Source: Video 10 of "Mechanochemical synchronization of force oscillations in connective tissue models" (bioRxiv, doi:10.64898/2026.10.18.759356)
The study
The authors embed spheroids of fibroblasts in 3D matrices, film them, and use beads in the gel to measure the forces the cells apply to their surroundings. They vary the matrix and the signalling of the cells.

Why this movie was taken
It compares two matrices. Each panel shows a spheroid made from 4000 primary human breast cancer-associated fibroblasts (luminal B tumour). Left: collagen type I, 1.2 mg/ml, which stiffens when strained. Right: alginate dialdehyde-gelatin (ADA-GEL; 2.5% ADA and 2.5% gelatin by the caption), described as linearly elastic. Brightfield, no fluorescent marker; the small specks are 4 µm beads that follow gel deformation. The Methods say the equatorial plane is typically imaged. The ADA-GEL images are stabilised to correct bulk drift from swelling. Printed clock (h:min:s) 0:00:00 to 10:28:00, about 2 min per frame; the caption says 24 or 48 h of imaging, so this file may be only part. Scale bar 300 µm.

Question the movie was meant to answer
How do the spheroid and the surrounding beads behave over time in each matrix, and does this differ between the two?

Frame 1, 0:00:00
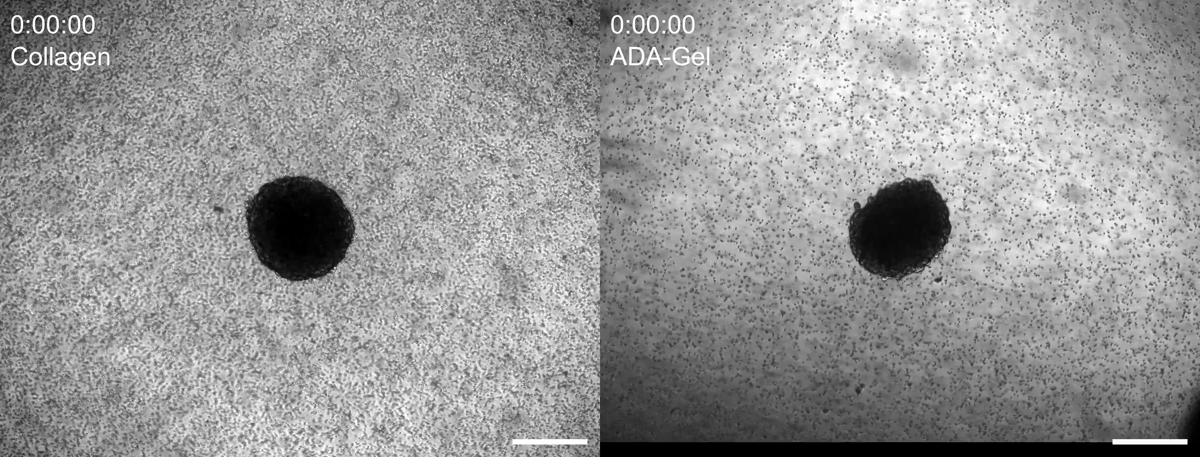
Each panel holds one aggregate of about 4000 cancer-associated fibroblasts, bound to one another and packed so densely that transmitted light barely passes, set in a gel seeded with passive beads. Such fibroblasts are contractile: in other work, cells at a spheroid's edge grip the matrix through integrins, and actomyosin pulls that grip inward. Collagen type I offers integrin-binding fibres that align and stiffen under tension, so pull should be passed far from the source. In ADA-GEL, gelatin supplies the adhesion sites, while the covalently crosslinked alginate network, roughly linearly elastic, should let displacement fade over a shorter distance. The beads will report this, since inward bead movement means the cells are hauling on the gel.

At time zero neither spheroid shows signs of having engaged its matrix. Both are compact, roughly 400 µm across, the collagen one nearly round and the ADA-GEL one slightly oval with a few cells bulging from its rim. No protrusions or invading cells reach into either gel, and the beads show no obvious radial alignment or crowding around the spheroids; in ADA-GEL they are scattered right up to the rim. One frame cannot show force, so this is the reference state, though some pull may have preceded filming.

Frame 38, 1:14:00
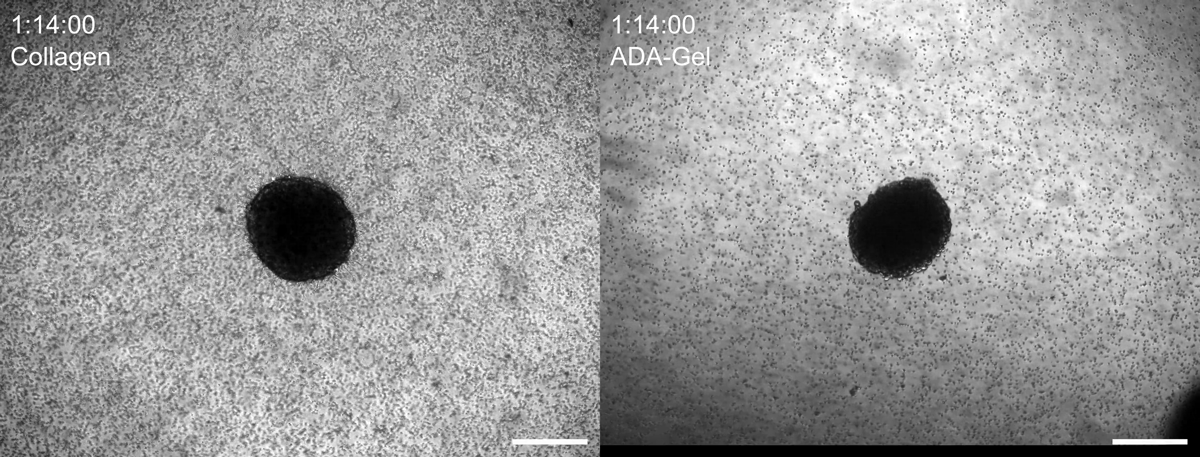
The collagen fibroblasts have already begun to pull on their matrix, gently and from all sides. Beads all round the spheroid creep inward from the start, by about 2 µm at 0:38 and 3 to 4 µm by 1:14 near the rim, and by a smaller amount several hundred micrometres away. A pull that is inward in every direction and weakens with distance fits actomyosin traction passed on by the fibre network, although some settling of the fresh gel could add to it. The aggregate broadens by roughly 10 µm with a slightly more irregular rim, as expected if surface cells start to spread onto fibres. Traction therefore comes before any visible protrusion: short-lived adhesions at the surface are probably enough to load the collagen.

In ADA-GEL the spheroid nearly keeps its size and outline; only a rim cell or two stand out more distinctly. Displacement there is concentrated in the first 12 to 24 minutes, is mostly a sideways shift of the field, and then largely stops. Early swelling of the hydrogel and its drift correction explain this better than contraction, which should build over time and point inward. Neither spheroid shows cells invading.

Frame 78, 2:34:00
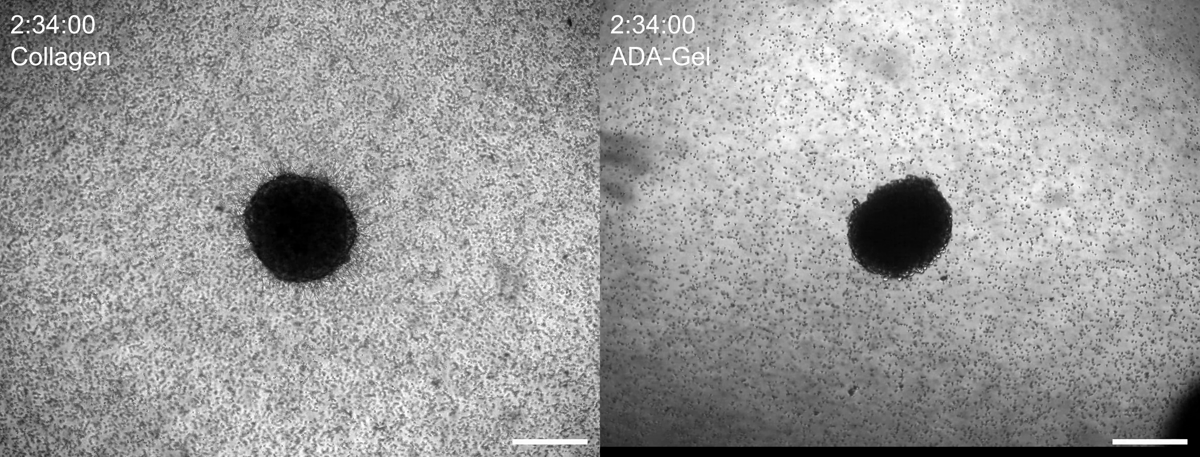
The collagen spheroid has now clearly engaged its matrix. A fringe of fine radial streaks, faint around 1:28, becomes distinct by about 1:54 and surrounds most of the rim by 2:34, reaching roughly 50 to 80 µm into the gel. Surface fibroblasts are probably extending thin protrusions along collagen fibres while actomyosin draws those fibres into radial alignment; brightfield cannot separate protrusions from aligned fibres or beads. The gradual, all-round onset fits many rim cells maturing adhesions in parallel. Cell bodies remain in the aggregate, which widens by only about 10 µm, so this precedes invasion.

Traction continues beneath this outgrowth at a steady 2.5 to 3 µm per hour. Beads in every direction have now come 6 to 8 µm closer near the rim and about 5 µm at several hundred micrometres, the long reach expected of a fibrous network under tension.

The ADA-GEL spheroid shows no such fringe. Its rim cells remain rounded and bulge slightly more, and the beads around it drift outward on average by about 4 µm, near and far alike, which is swelling of the gel and not pull. Gelatin may offer adhesion, but the nonfibrillar, crosslinked alginate mesh probably gives these cells neither fibres to align nor easy routes for protrusion.

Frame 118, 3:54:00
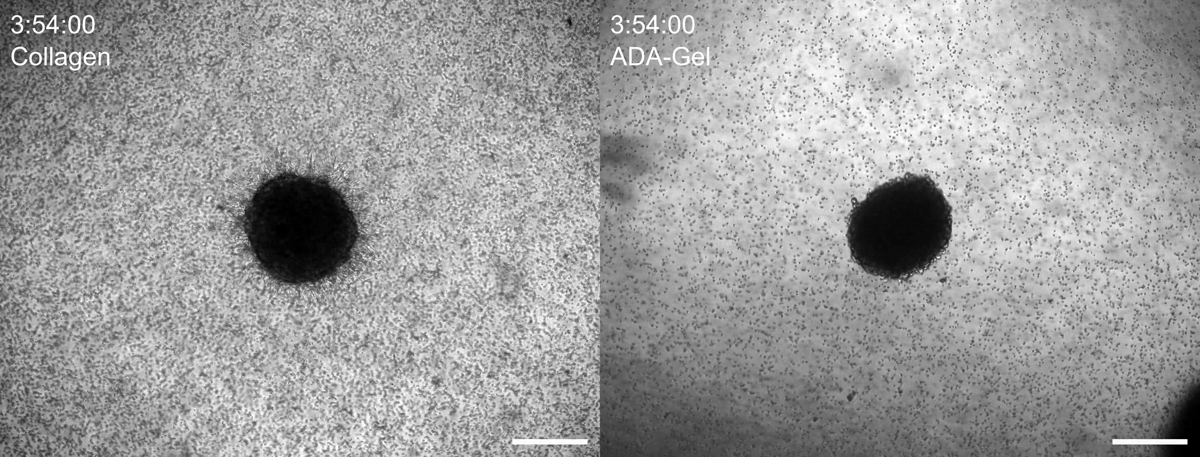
The collagen fibroblasts are now extending outward while the aggregate stays whole and keeps hauling on the gel. The diffuse fringe has sharpened into separate dark, radial spikes, first distinct around 3:00 and steadily more numerous and thicker by 3:54, most reaching about 50 µm and a few near the upper rim nearer 100 µm. This favours real cell protrusions, probably lengthening along fibres that neighbouring cells have aligned, though brightfield still cannot exclude bundled collagen within some of them. The dense core barely changes in width and no cell body has clearly detached, so this looks like leading-edge extension, the usual prelude to invasion. Beads in all directions have been drawn in by about 11 µm near the rim and 7 µm farther out. The inward movement is smooth, so cells around the rim are adding to the pull without pausing or releasing together.

In ADA-GEL, the same cell type does not draw its surroundings in: beads move outward on average by a further 6 to 7 µm, equally near and far, as a swelling gel would carry them, and rim cells remain rounded without protrusions. That persistence weakens a simple delay in adhesion and fits a matrix that resists spreading, although weak traction could hide beneath the swelling.

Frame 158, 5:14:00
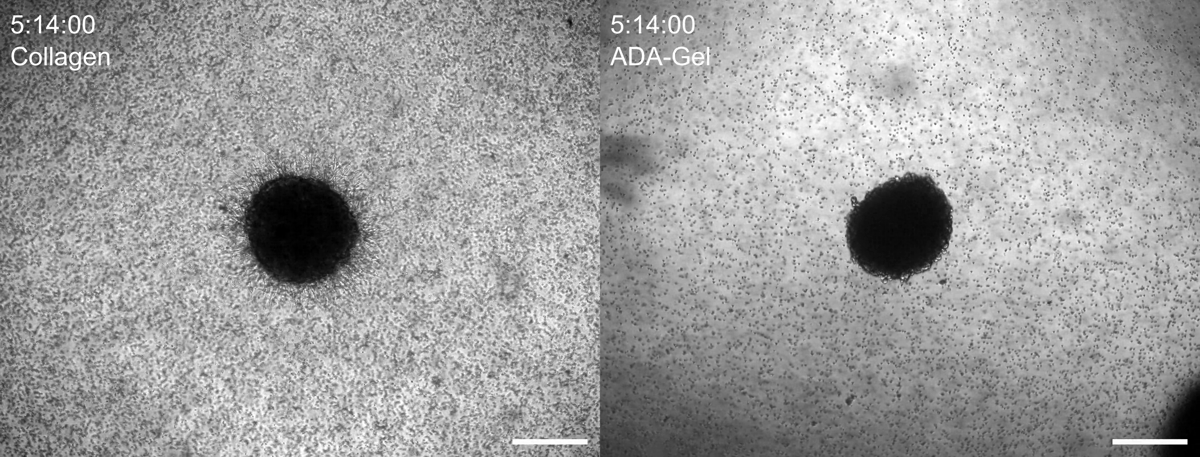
The collagen fibroblasts end this interval with their first collective twitch. After about five hours of smooth inward pull, the core narrows by 2 to 3 µm around 4:56 to 4:58; the gel then springs back, with beads on every side moving outward by nearly 2 µm near the rim by 5:02. Within about eight minutes they are hauled in to where they had been, and the pull goes on faster than before. Because all sides let go within a frame or two, the fibroblasts must be coordinating contraction and release across the spheroid. In earlier work, spheroids of luminal B breast cancer cells in collagen twitched in the same synchronised, radially symmetric way [PMC7192581]. The signal that links the cells is not visible here.

More surface fibroblasts also join the outgrowth. Gaps between spikes fill in until a dense radial fringe surrounds nearly the whole rim, mostly 50 to 80 µm deep with the longest strands near 100 µm. The core otherwise keeps its width and no cell has clearly left it. Beads have come in by about 15 to 17 µm near the rim but only 8 µm farther away, so strain is now concentrating close to the cells.

In ADA-GEL no spikes form and no twitch occurs. Beads drift outward on average by a few micrometres more, again equally near and far, and a few rim cells bulge while remaining rounded, which fits confinement by the mesh in a swelling gel. Weak adhesion could look the same.

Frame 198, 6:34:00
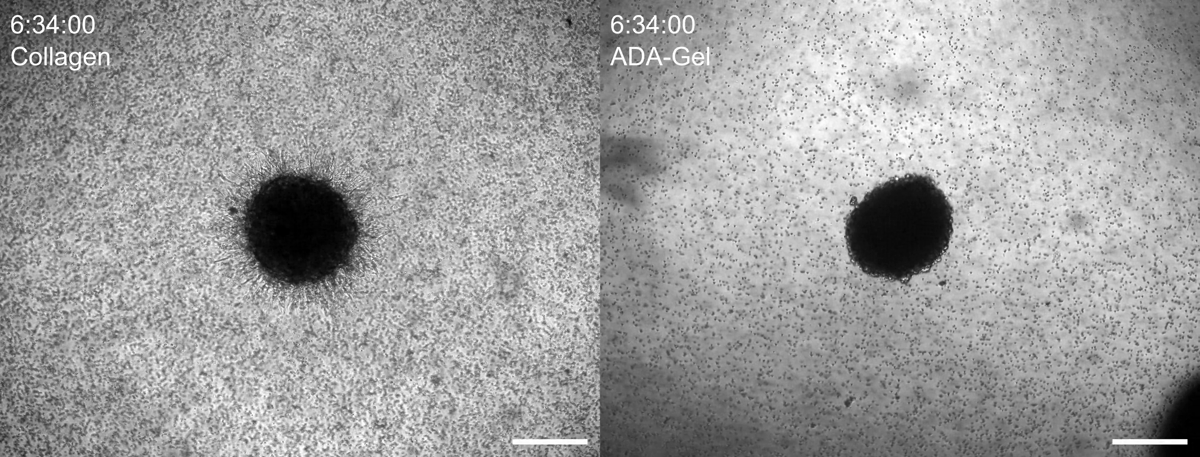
The collagen fibroblasts pull hardest on their matrix in this interval and twitch a second time. Between twitches, beads near the rim come in at about 10 µm per hour, more than twice the rate before the first twitch, and by 6:34 they have been drawn in by nearly 30 µm, against about 10 µm several hundred micrometres away. At about 5:50 the core narrows by some 3 µm, the beads rebound outward by 2 µm until 5:56, and within eight minutes the pull has restored their position. This comes about 54 minutes after the first event, so contraction and release are repeating. Strained collagen is probably stiffer near the rim and gives protrusions firmer tracks: the radial strands lengthen, many to about 100 µm and the longest to nearly 140 µm.

The fleck beside the rim, which until about 5:28 moved inward with the beads around it, now outruns them and closes almost 40 µm, rounding up as it goes. It may be a cell drawn in by a protrusion or migrating on its own, so it adds little to the evidence from the beads. No cell body has clearly left the aggregate.

The ADA-GEL fibroblasts remain confined: rim cells bulge a little more but stay rounded, without spikes. The outward drift of the beads has nearly stopped, and no inward pull or twitch replaces it.

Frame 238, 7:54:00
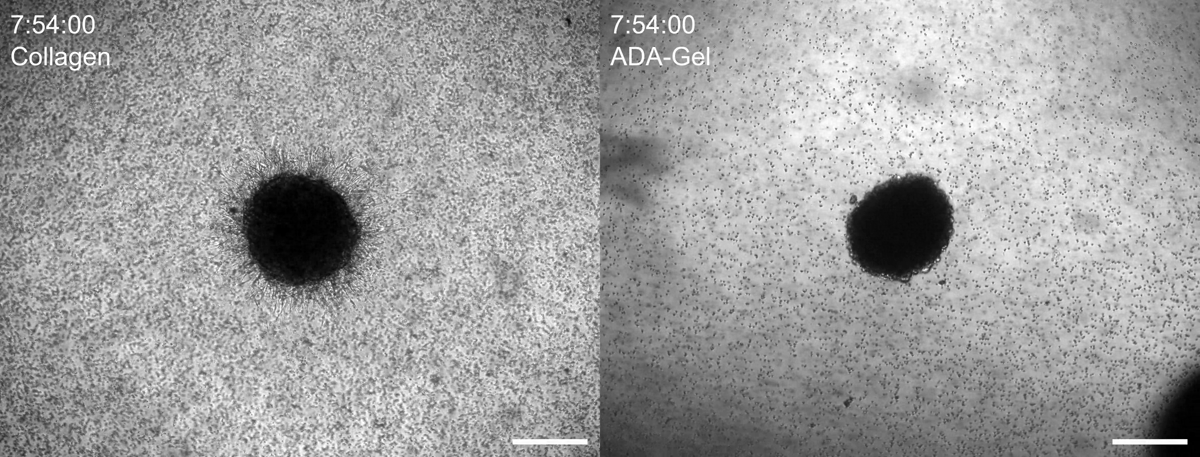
The collagen fibroblasts now alternate steady pull with regular, larger twitches. At about 6:48 and again at 7:40 the core narrows briefly by 3 to 5 µm; beads on every side then rebound outward by about 3 and 3.5 µm near the rim within six minutes and are drawn back over about 20 minutes. The events come 52 to 56 minutes apart, and each lets go of more strain than the one before. Each release spends much of the gain from the preceding pull, so net inward displacement near the rim grows by only about 2 to 3 µm in this interval although the cells pull throughout. A shared contraction followed by release probably needs cell-cell coupling or a mechanical signal through the taut matrix; these images cannot tell which.

The fringe thickens more than it lengthens. It darkens and fills in around the rim, with the longest strands still about 140 µm out, as more surface cells probably send protrusions along already aligned fibres. The core ends about 10 µm wider, and no cell body has clearly left it. The fleck beside the rim barely moves.

In ADA-GEL the beads neither come inward nor twitch, and the rim cells stay rounded, without spikes. A blurred patch shifts while in-focus beads hold, so it probably lies in another plane and says nothing about force.

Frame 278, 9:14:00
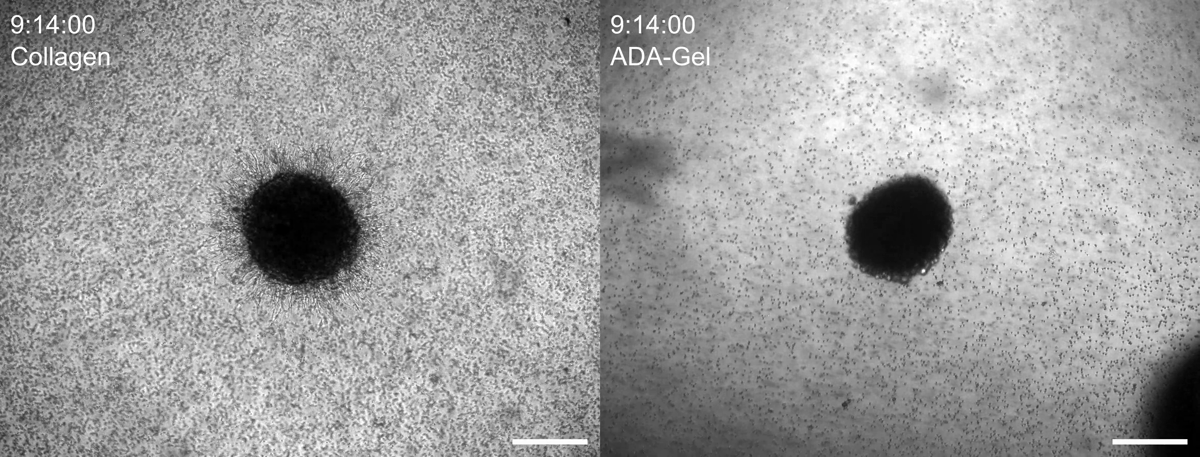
The collagen spheroid gives its strongest twitch so far after a longer build-up of tension. For more than an hour after the last release, beads near the rim come steadily inward at about 6 µm per hour. At 9:02 the core contracts by about 9 µm within one two-minute frame and jerks the nearest beads inward by almost 3 µm on all sides; over the next six minutes core and beads spring back, the beads by nearly 5 µm. This order, squeeze and then release, shows that the twitch starts as an active contraction of the whole aggregate and is not simply a loss of grip. The pause before it was about 80 minutes instead of 50 to 55, so the rhythm is irregular.

The fringe meanwhile changes little, with its longest strands around 140 µm, and the core widens by a few micrometres apart from the twitch. No cell body has clearly left. The fleck beside the rim comes in by about 10 µm. The outgrowth is near steady, but the force on the matrix is not.

In ADA-GEL, the fibroblasts still send out no spikes, and beads show neither inward movement nor twitches. The rim blurs as focus shifts, so rounding or bulging of single cells can no longer be judged well. The matrix contrast therefore persists in both outgrowth and traction: rhythmic pull in collagen, continued confinement or weak engagement in ADA-GEL.

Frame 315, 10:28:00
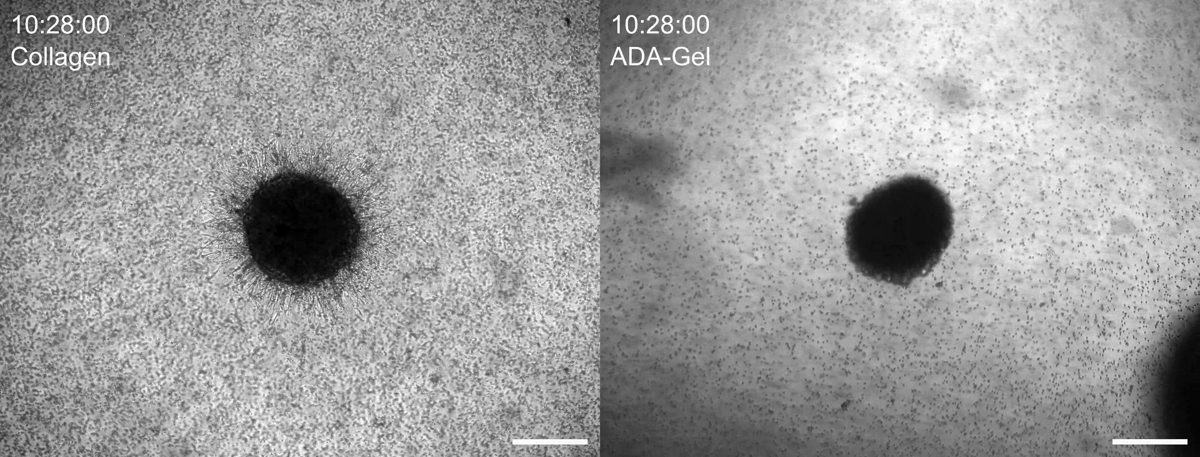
The collagen fibroblasts continue to pull, twitch and extend to the end of the clip. At about 9:52 the core narrows by 6 to 7 µm, the beads rebound outward by about 3 µm near the rim until 9:56, and they are then drawn in again over roughly 25 minutes. This sixth event follows the fifth by about 50 minutes. Between events the pull still runs at 8 to 9 µm per hour, so beads finish about 40 µm closer near the rim but only about 11 µm closer several hundred micrometres out: the matrix next to the cells carries most of the strain and has probably stiffened most. The radial strands look darker and more distinct, particularly below the core, where the longest reach about 150 µm. The core has kept widening slowly, and no cell body has clearly left, so cohesion still outweighs the pull toward the matrix. Outgrowth and traction rise together, but this does not show that one drives the other.

The ADA-GEL fibroblasts still send out no spikes, and the beads nearby show no pull toward them and no twitch. More than ten hours without outgrowth makes a short delay unlikely, but confinement by the mesh, weak adhesion and a slower response in this matrix remain unseparated.

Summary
Cancer-associated fibroblasts grip a matrix through adhesions, pull with actomyosin and extend protrusions where the matrix permits. In collagen the spheroid pulled from the start: beads on all sides crept inward, by 3 to 4 µm near the rim at 1:14 and 6 to 8 µm at 2:34, before and while a radial fringe formed. The fringe, faint at 1:28, sharpened into spikes from about 3:00, was dense by 5:14 and had its longest strands about 150 µm out at 10:28. From about 4:56 the spheroid also twitched as a whole. Six times, at roughly 5:00, 5:54, 6:52, 7:44, 9:06 and 9:56, the core narrowed briefly, the beads rebounded outward by about 2 to 5 µm within minutes, and the cells drew them in again over 8 to 30 minutes. Beads near the rim ended about 40 µm closer, those several hundred micrometres away about 11 µm. Cell bodies apparently stayed in the aggregate.

In ADA-GEL, the same type of fibroblast sent out no visible protrusions through 10:28. Beads moved outward on average by 15 to 20 µm, mainly before 5:14, unevenly by direction but by similar amounts near and far, as in a swelling gel. No inward pull or twitch appeared.

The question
The movie answers the question for this pair. In collagen the beads converge on the spheroid, most strongly near it, and this inward pull is interrupted by synchronised outward rebounds from about five hours on, while a radial fringe grows (frames at 2:34, 5:14, 7:54 and 10:28). In ADA-GEL the spheroid stays compact and without spikes, and its beads show swelling only, so any traction is too weak to see beneath it. The twitches are too small to notice in single frames but stand well above bead noise. Such twitching is known from luminal B spheroids in collagen [PMC7192581]. One spheroid per matrix cannot show that strain stiffening is the cause: the gels also differ in fibres, pore size and adhesion. Displacement is not force without a model of each gel, and late blur hides fine changes at the ADA-GEL rim.

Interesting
First, each twitch begins with a squeeze and ends in release. The core narrows by 2 to 9 µm within a frame or two, and then core and gel spring back. A wave of contraction passed from cell to cell, or a stretch signal carried by the taut collagen, could synchronise thousands of cells. I am sure of the sequence, unsure of the trigger; at two-minute sampling a travelling wave cannot be followed. Faster imaging with a calcium reporter, and blocking gap junctions or myosin, would separate these.

Second, twitches start only after the collagen has been strained for hours, and their size rises from under 2 to almost 5 µm over the first five, before a smaller sixth. Strain stiffening may strengthen feedback through adhesions, or cells may simply mature with time. Confidence in the cause is low. Spheroids in pre-stretched collagen, or in a linear gel with matched stiffness and adhesion sites, would test it.

Third, the collagen core ends about 45 µm wider even as it pulls matrix inward, and the ADA-GEL spheroid also widens by 15 to 20 µm. Part of this is probably common to both, such as spreading or loosening after embedding; in collagen, outward-moving surface cells or the darkened bases of protrusions may add the rest. I am fairly sure of the widening, unsure of its cause. Labelled nuclei and membranes in 3D would help.

